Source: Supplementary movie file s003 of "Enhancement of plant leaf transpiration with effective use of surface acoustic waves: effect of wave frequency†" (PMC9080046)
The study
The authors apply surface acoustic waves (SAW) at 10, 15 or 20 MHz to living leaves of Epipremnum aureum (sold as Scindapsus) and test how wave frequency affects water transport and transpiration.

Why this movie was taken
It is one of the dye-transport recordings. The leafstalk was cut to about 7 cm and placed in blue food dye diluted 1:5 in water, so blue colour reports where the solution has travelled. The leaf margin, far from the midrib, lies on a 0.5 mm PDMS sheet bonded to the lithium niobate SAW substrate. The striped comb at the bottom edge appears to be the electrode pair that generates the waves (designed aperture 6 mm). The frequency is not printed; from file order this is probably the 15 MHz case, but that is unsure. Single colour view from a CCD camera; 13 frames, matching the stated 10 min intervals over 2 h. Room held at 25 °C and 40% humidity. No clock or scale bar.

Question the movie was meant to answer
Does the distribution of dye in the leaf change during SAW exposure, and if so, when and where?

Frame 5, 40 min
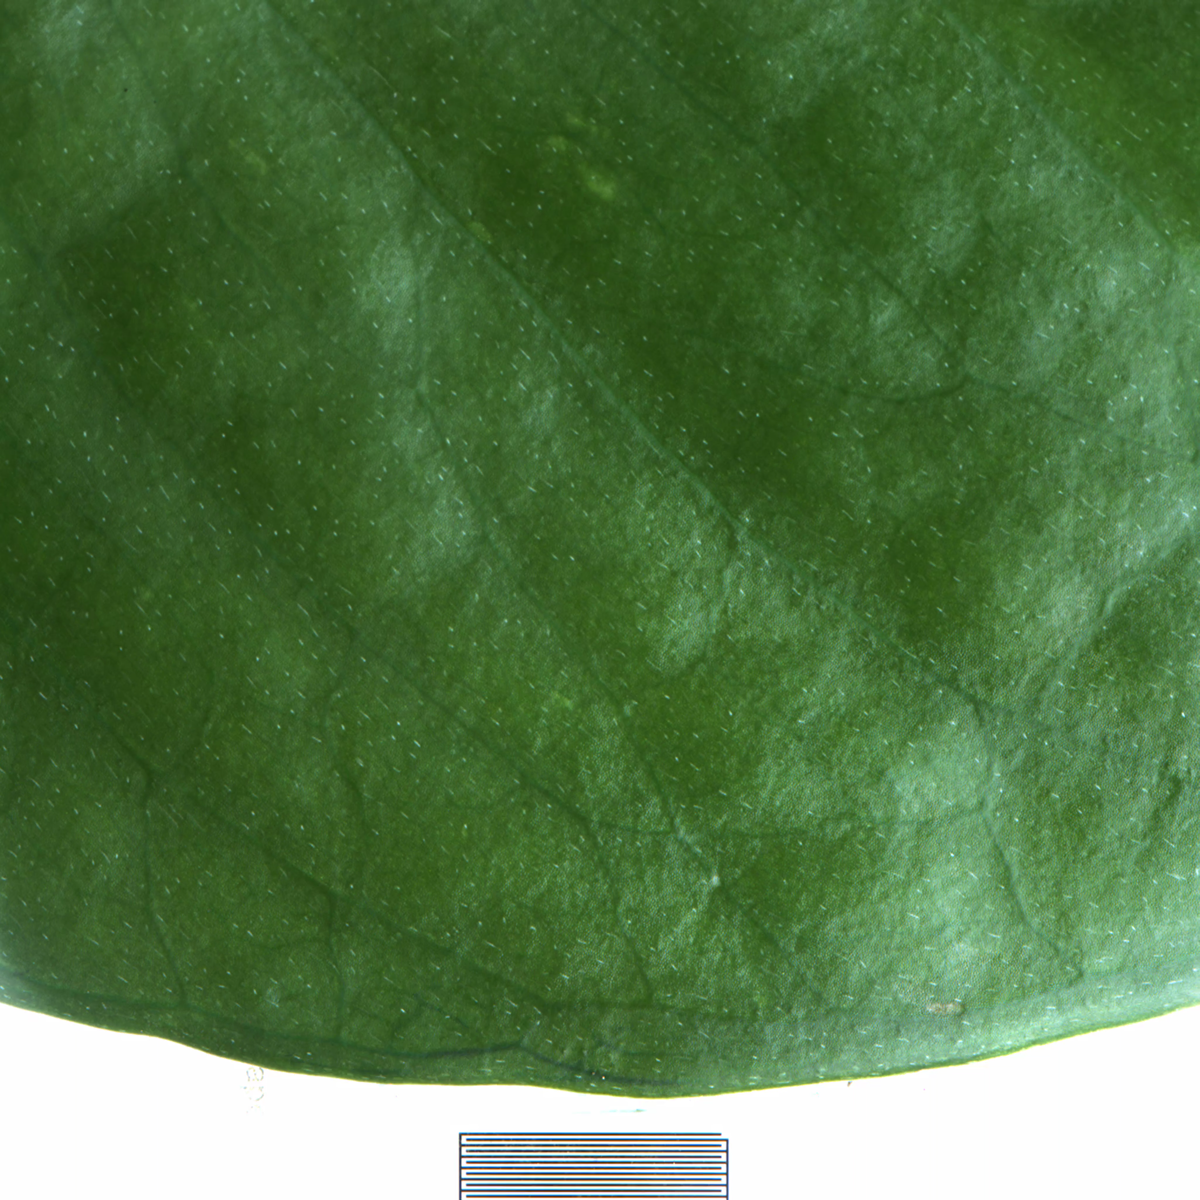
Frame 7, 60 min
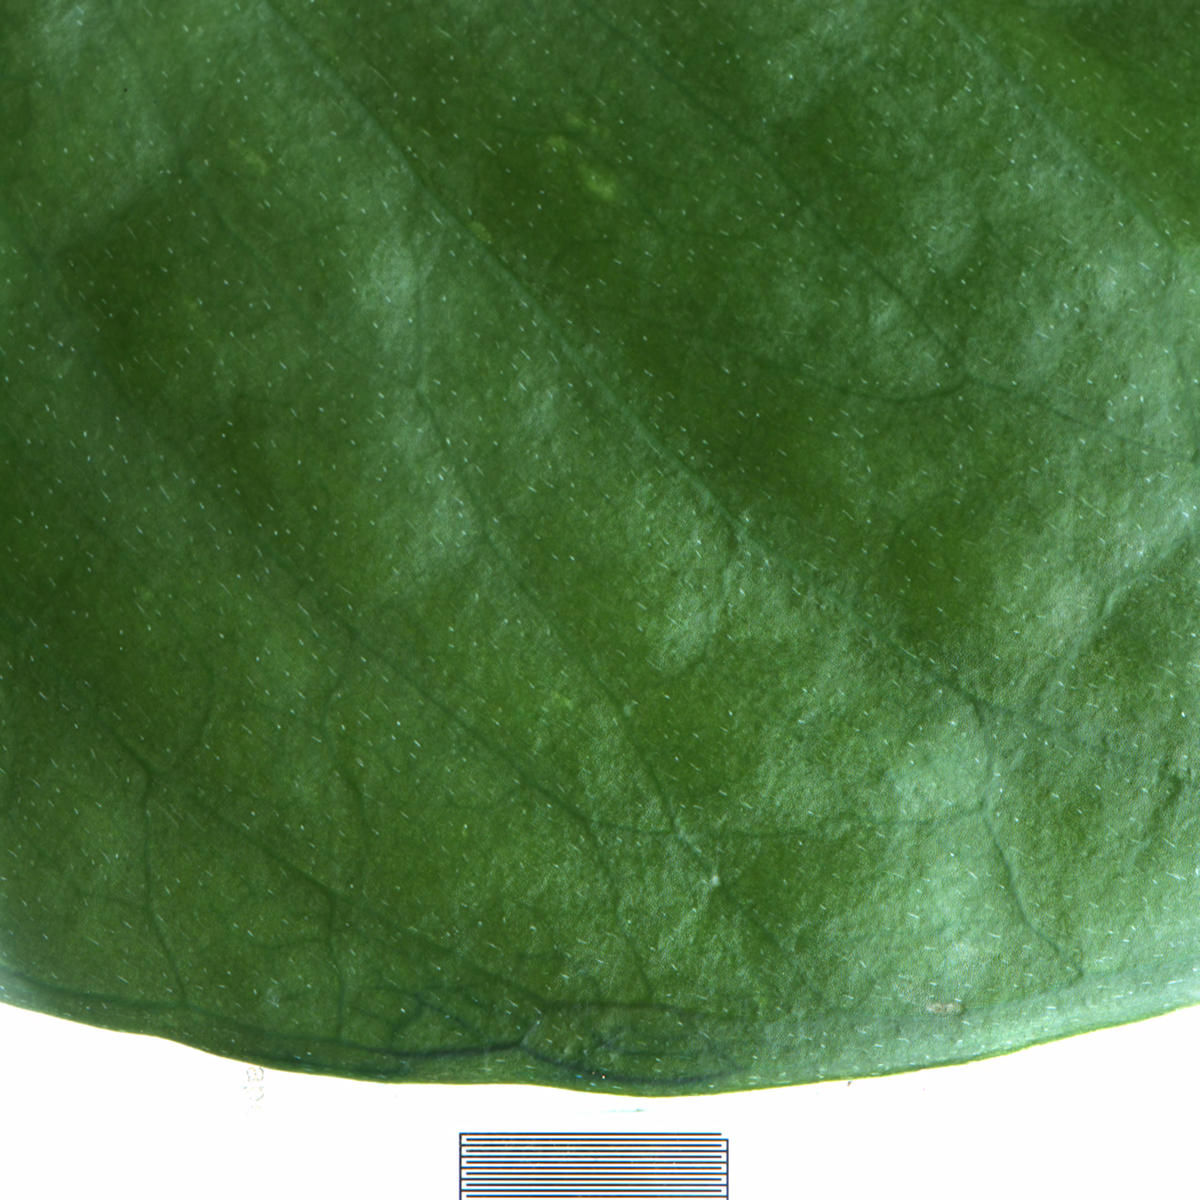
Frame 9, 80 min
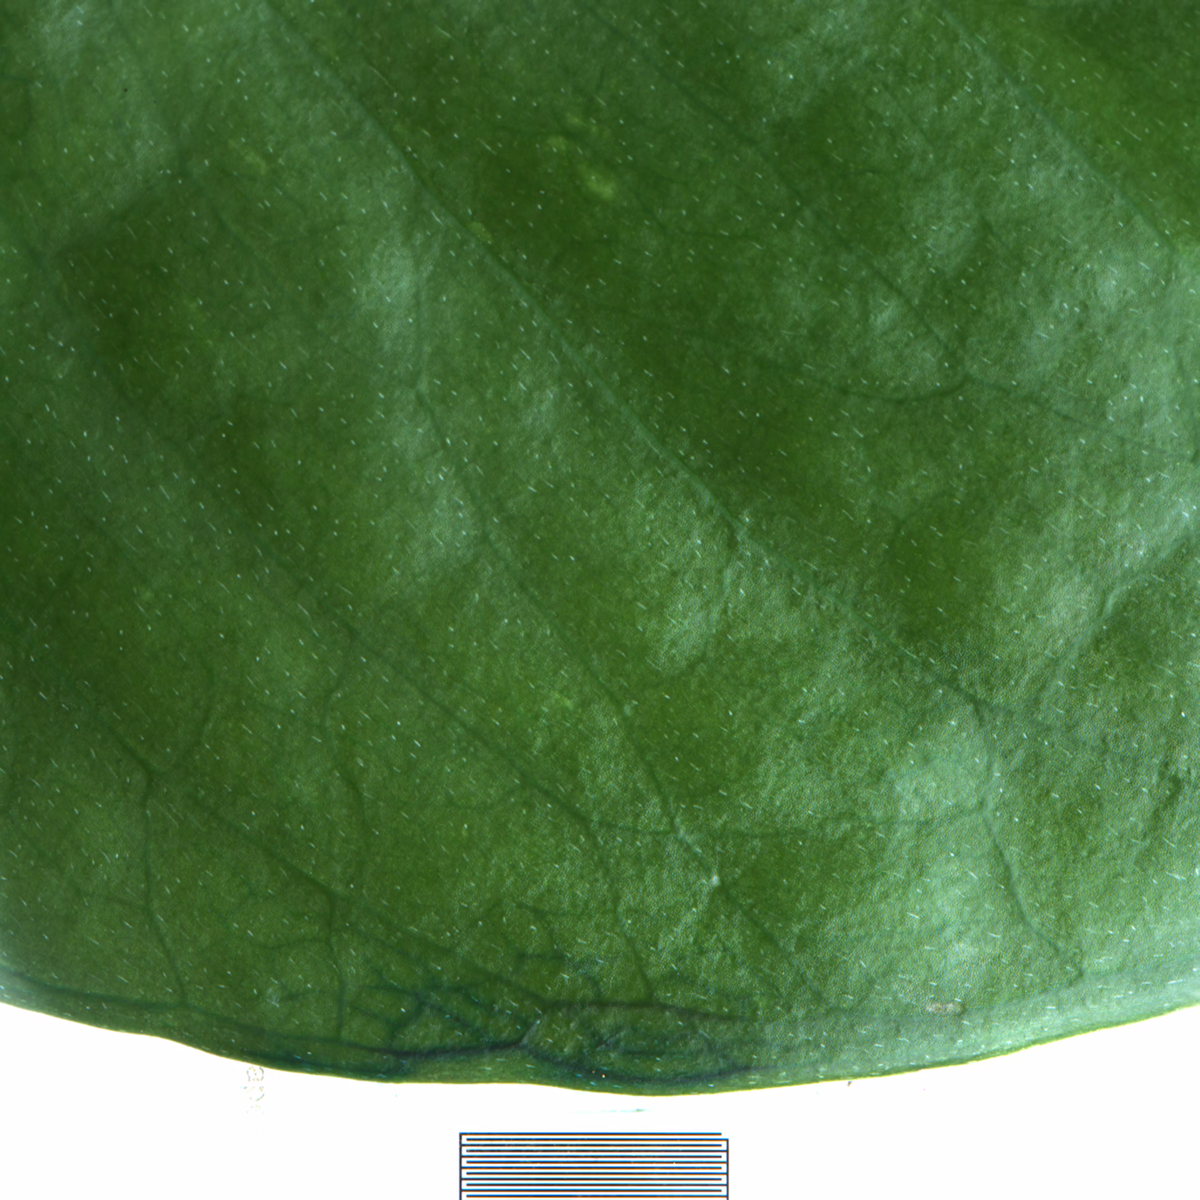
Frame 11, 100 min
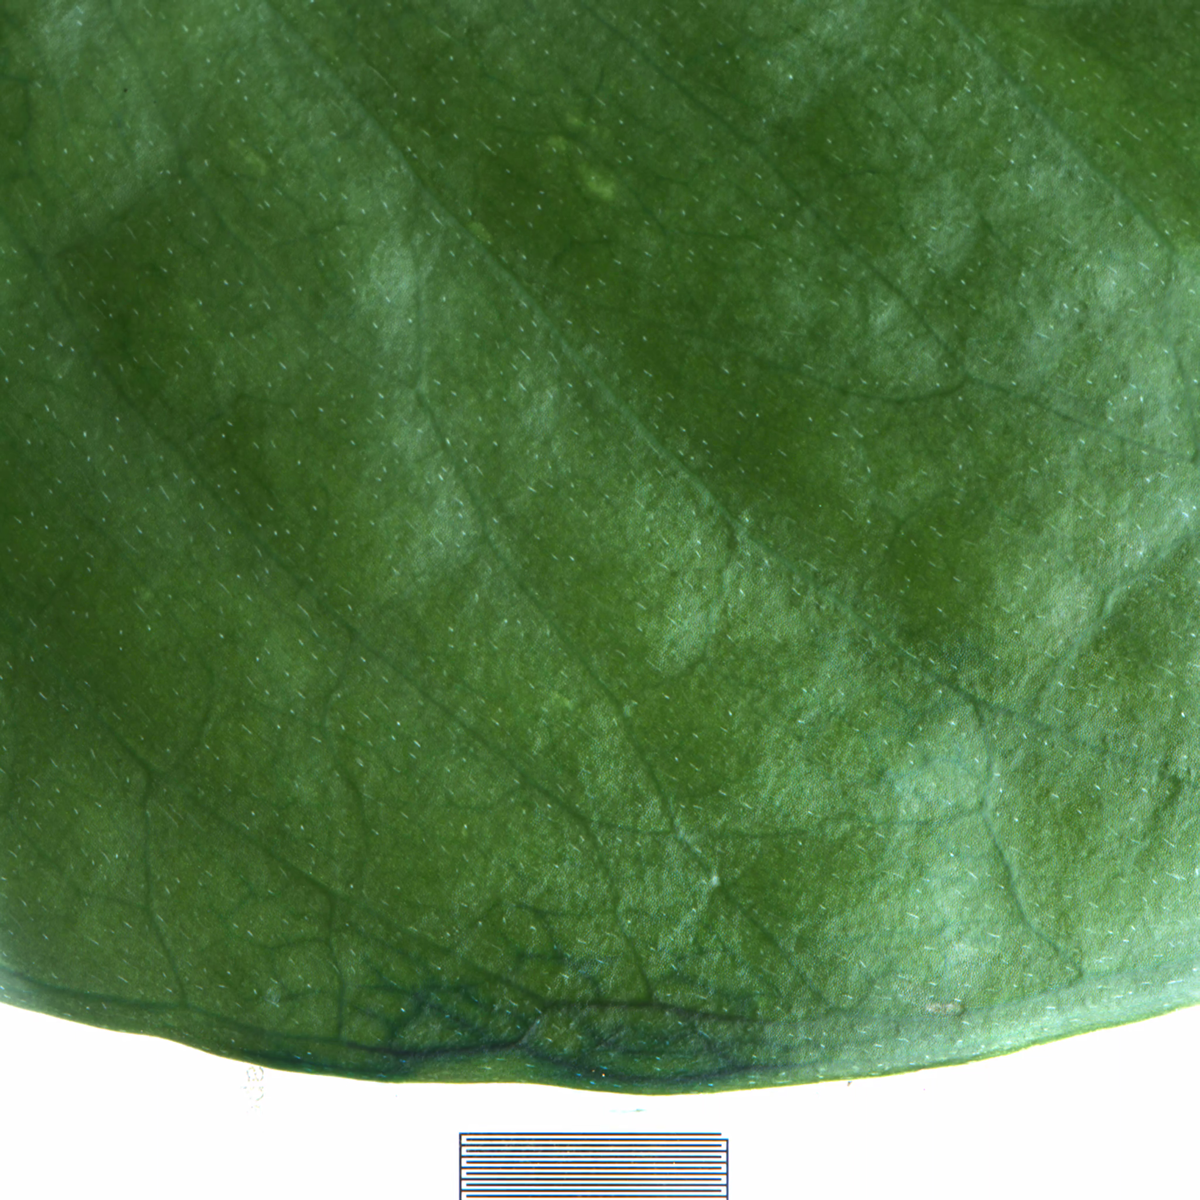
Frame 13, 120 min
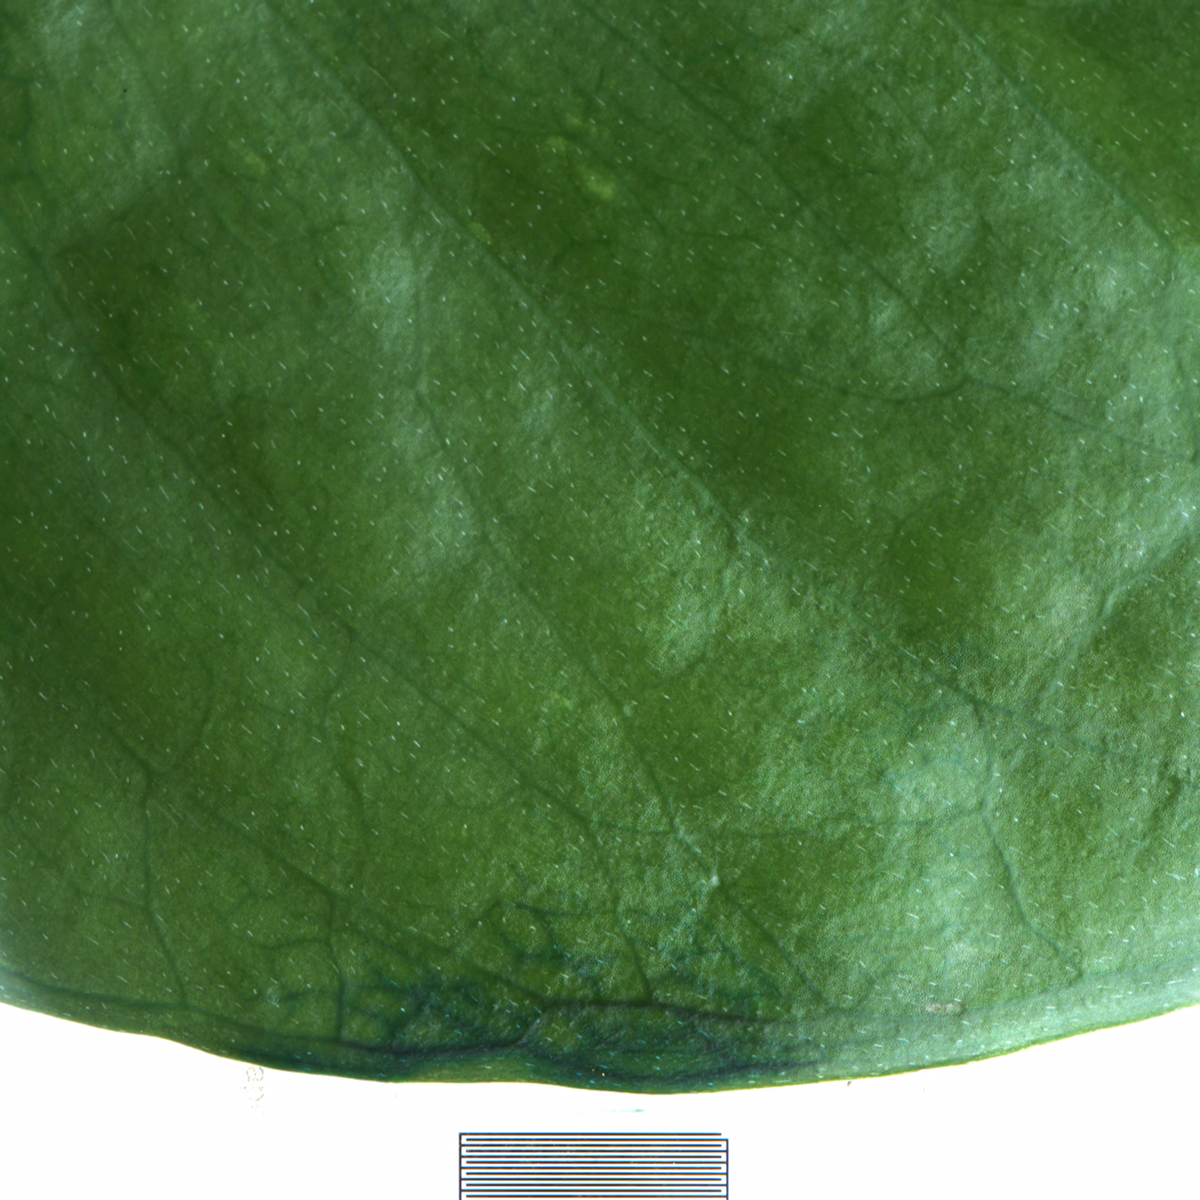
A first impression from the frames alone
Two stain textures: a diffuse dusky band mostly in front of the electrodes, crisp vein mesh toward the flank. Seen: from about 70 min, and most clearly at 110-120 min, the band facing much of the electrode width darkens diffusely between veins, while toward the stained flank dye outlines separate veins with greener gaps. Inference: the notes treat the stain as one zone, but two processes may overlap, retention inside minor veins (also outside the aperture) and escape of dye into walls or air spaces where acoustic exposure is greatest. The diffuse part may then be a better marker of direct SAW action than total stained area. Unresolved fine veinlets or softer focus could mimic it.

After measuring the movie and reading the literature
Filled leaf stain tracks dye load, not electrodes
In three filmed leaves, blue dye first outlined veins and then filled a patch at the leaf edge, but once vein dye and vein density were matched we found no consistent extra filling in front of the electrodes, and in one leaf the patch lay mostly beside them.

When a cut leaf drinks blue dye, colour first draws the veins and later tints the areoles between them. The first reader saw both patterns at a leaf margin exposed to surface acoustic waves and proposed two processes: dye held in veins at the flank, and dye escaping into tissue facing the electrodes. Sections, an unexposed leaf and a map of the sound field would be needed to test that; none exists here.

The patterns are real. Focus is stable. Areoles in the band in front of the right half of the electrodes darken from 0.03 log units at 40 min to 0.44 at 120 min, while two left-flank areoles reach 0.14 and 0.25. At coarse scale location matters: 11 of 14 windows inside the aperture are filled, 1 of 9 on the left.

The boundary, however, is not the aperture. A strip outside it on the left reaches 0.60, while an areole inside stays at 0.24. Across the paper's three leaves, all show mesh turning into a filled band, but only two have the band in front of the electrodes; at 20 MHz it lies mostly to their left.

The deciding comparison is the first reader's own: do areoles darken more inside once vein dye and vein density are matched? In 3 of 3 leaves the all-window effect then spans zero (-0.002, 0.011, 0.011). Not everything agrees. Matching vein dye alone leaves positive effects at 10 MHz (0.020) and 20 MHz (0.085); restricting the main leaf to its left flank leaves 0.040 [0.003, 0.076], which spans zero after glare and edge distance are added; and an evenness test on the last 20 MHz frame was positive (0.128). An acoustic effect on escape is therefore unsupported, not excluded.

The best account is a single sequence: dye loads veins, then appears between them where loading and vein density are high. Because vein density removes or shrinks the residual effects, unresolved veinlets probably contribute to the dusky look. Cell walls, air spaces and veinlets cannot be told apart in these images. Nor does matching test whether sound drew more dye into the region in the first place, which is the authors' claim.

The source paper already says dye concentrates in veins and mesophyll and its figures show the patch. The earlier rose study describes dye leaving veins for spongy mesophyll at the acoustic site. What remains new is a mostly negative matched comparison in three leaves, one per frequency, which gives no support to the diffuse stain as a better marker.

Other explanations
1. Dense, partly unresolved veinlets plus light scatter make the band look filled (about 22% as main cause; overlaps with the best explanation). For: adding vein density is what removes the remaining effect in s004 and reduces it in s002; at frame 8 the main band shows fine parallel veinlets. Against: areoles at least 5 px (about 0.11 mm if the aperture is 6 mm) from detected veins reach 0.4-0.5 and darken late, though undetected veinlets may run there.
2. Two processes, with acoustic exposure driving escape into walls or air spaces (about 10%). For: bands mainly face the electrodes in 2 of 3 leaves; the positive residuals listed above; interveinal delivery at a SAW site in rose. Against: no consistent inside effect after vein matching, and 20 MHz mostly off axis. The authors say the left was slightly more influenced at 10 and 20 MHz through phase mismatch, so nominal aperture is an imperfect proxy for exposure.
3. Focus, drift or lighting artefact (about 3%). Against; the far-left unstained patch changes only 0.07.
Heating of the PDMS (24 to about 30.5 C, Fig. S4B) could raise evaporation beyond the aperture; the rose paper found little effect at 30 C. It is a possible driver of the sequence, untested here.

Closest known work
PMC5374464 (passages opened): rose leaf, SAW near 10 MHz, 2 mm aperture, blue dye and fluorescein. Same: dye is in veins first, then slowly enters the area between veins (spongy mesophyll), brighter at the SAW site; dark spots also appear around rather than at the site. Differs: species, cooled device, smaller aperture; no vein-matched comparison in the passages read. PMC9080046 (source, opened): same leaves, asserts veins plus mesophyll. Left as new: only the matched comparison in three leaves, mainly a negative result.

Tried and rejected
Focus or drift: rejected. Matching on mean dA partly conditions on the filling itself; kept but replaced as main evidence by vein matching. The spike control showed a check responds to 0.05 haze in main (+0.053, all frames) but not in s002, where that evenness test is uninformative. Edge detection failed in a check and for s002 in a check and was replaced. s004 shifts 2-3 px between frames 9 and 10; frames were registered. Searches on acoustic infiltration, apoplastic dye and margin heating gave nothing closer.

